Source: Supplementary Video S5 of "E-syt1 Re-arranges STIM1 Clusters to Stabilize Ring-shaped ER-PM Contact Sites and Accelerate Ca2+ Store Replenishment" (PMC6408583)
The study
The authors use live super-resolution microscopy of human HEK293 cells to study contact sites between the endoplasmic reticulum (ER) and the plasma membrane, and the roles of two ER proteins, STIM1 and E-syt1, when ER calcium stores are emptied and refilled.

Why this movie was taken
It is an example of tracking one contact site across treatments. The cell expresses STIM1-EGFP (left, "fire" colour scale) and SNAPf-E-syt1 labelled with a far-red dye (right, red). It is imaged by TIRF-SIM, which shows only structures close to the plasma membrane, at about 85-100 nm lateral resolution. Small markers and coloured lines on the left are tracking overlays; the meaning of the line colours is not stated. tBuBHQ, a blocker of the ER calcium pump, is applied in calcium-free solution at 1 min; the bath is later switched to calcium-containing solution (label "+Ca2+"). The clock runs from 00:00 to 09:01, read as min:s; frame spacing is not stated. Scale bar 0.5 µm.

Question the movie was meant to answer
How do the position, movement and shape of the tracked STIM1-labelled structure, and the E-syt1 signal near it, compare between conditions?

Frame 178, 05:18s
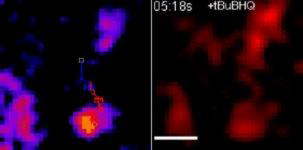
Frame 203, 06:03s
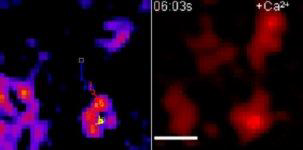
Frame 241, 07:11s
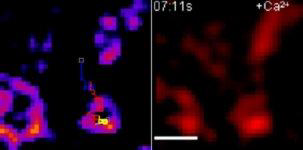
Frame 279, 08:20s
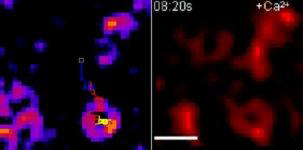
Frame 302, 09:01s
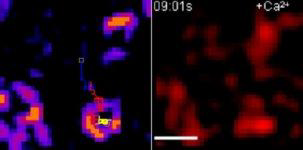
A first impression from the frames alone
After calcium returns, a solid STIM1 punctum becomes a long-lived ring with no obvious loss of STIM1. Seen: the dense punctum opens a gap in the first image after the calcium label. The gap closes at about 05:29-05:34, reopens, and from 05:52 becomes a hollow that lasts to the end. The ring is about as wide as the former punctum and the site keeps close to 30% of the STIM1 in view, so STIM1 seems to be redistributed within an existing domain. Known: without refilling, STIM1 should stay clustered. Inference: calcium entry, probably through E-syt1, reshapes the membrane contact into a STIM1-rich rim and a different centre. The false start suggests that something reversible happens before the shape locks. The authors probably made this movie to show the ring, so the new part is the open-close-reopen sequence. The track overlay covers some of the hollow and upper rim.

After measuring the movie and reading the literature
STIM1 punctum becomes ring after calcium returns
At one tracked contact between the ER and the cell surface, a solid cluster of the calcium sensor STIM1 hollows into a lasting ring after calcium is given back; this is the source paper's main result, and only a brief first opening about half a minute before the lasting ring goes unmentioned.

The decisive tests are missing: no calcium-free switch, no E-syt1 removal and no raw data. What follows is therefore what is seen at one tracked site, with cause inferred.

That site changes from a solid STIM1 cluster to a ring after calcium returns. An enclosed hole is found in 1 of 118 frames before the switch (61-178) and in about nine of ten frames after 198. Aligned averages agree: the centre falls from the brightest point to about a tenth of the rim. The track hides part of the hole, but unmarked pixels beside it are black.

The false start is also there. The cluster opens at frame 179, becomes a C, and is filled at 184-192 before the lasting hollow. Matched noise almost never makes such deep holes, and the ring average is detected in 300 of 300 draws. However, frame 179 also brings an abrupt sideways jump of the site and the upper strand, though hardly of the left cluster, and the Methods describe separate runs and a wash. The first gap may be partly a disturbance. Later C shapes make a fluctuating young ring a simpler reading than a special reversible step followed by locking.

Two claims must be narrowed. Near-constant panel totals mean that STIM1 loss cannot be judged. The structure also widens, from about 360 to 470 nm.

Rings recur in 3 of 3 companion movies and 7 of 7 followed sites, chosen because rings were visible; but 6 of 7 weaken by the last quarter, so persistence does not generalise. E-syt1 at the tracked site steps up in the very frame of the first gap, and STIM1 without expressed E-syt1 stays solid (Fig. S3). Against a simple E-syt1 dose, the site had more E-syt1 earlier without a ring, keeps its ring when E-syt1 has fallen, and 5 of 7 other sites hollow most after their E-syt1 peak. Sharpening of both channels and holes in the left cluster before calcium leave room for processing effects.

The ring is the paper's title result, sized in Fig. S4, shown in another cell line in Fig. S7 and modelled in Fig. 5. Later electron microscopy cites it but doubts part of the mechanism. I found no description of the brief opening. What remains new is a timing detail at one site, of low certainty. Many sites in raw data, aligned to calcium and calcium-free switches, would settle it.

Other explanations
1. Image jump, refocus or an acquisition break contributes to the first gap (about 30%). For: local jump at 179; Methods describe separate runs and a wash. Against: left cluster moves little; gap lasts five frames; clock is regular. It does not explain the ring from 199.
2. SIM processing or falling signal makes the hollow (about 10% as main cause). For: fine-to-coarse power rises in both channels (STIM1 0.07 to 0.27, E-syt1 0.016 to 0.06); left cluster has holes >0.3 in 50% of frames 151-178, before calcium; the upper strand gains holes too. Against: hole persists in averages; noise test negative; Fig. S3 stays solid. The noise test cannot exclude a reconstruction bias.
3. Overlay hides the centre (about 3%): unmarked black pixels.
4. STIM1 leaves the centre and is lost, rather than moved (about 25%): not excluded.
5. A tubule curls around or joins the punctum (about 15%): early C shapes fit; unresolved.
6. Photobleaching alone (about 3%): a ring with bright rim would not be expected; absolute intensity is unavailable.

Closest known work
PMC6408583, source (opened): nearest; same ring, cells and treatment. Left as new: only the about 15 s closure at 1 site and the weak timing relation to E-syt1.
PMC8995094 (opened at search terms): HEK-293T electron microscopy; cites the ring result and questions the 12 nm movement, suggesting concentration in contracting cortical ER. No live ring opening in the passages returned.
PMC7468131 (opened at search terms): E-Syts assist STIM1 clustering in T cells; cites the source; no ring dynamics in the passages.
PMC6658532 (opened at search terms): super-resolution STIM1/ORAI1 junctions; no ring in the passages.
Seven searches gave no other report of reversible STIM1 rings; titles and openings only.

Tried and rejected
Notch metric: false notches up to 0.82 from the red track at frames 162-178; not used. Frames 1-60: segmentation sometimes picked another object; not used. Absolute STIM1 amount: not usable. Fixed-window counts in S2-S4 were replaced by site-following counts; fixed-window S3 site (110,47) reached 83% where following gave at most 57%, and S4 (100,130) showed up to 22% before calcium against 3% when followed. E-syt1 is not always filled at the site: E-syt1 hole >0.3 in 7-13% of frames 81-150 and 34% of 271-302. Whole-field rigid shift at 179: not upheld for the left cluster.

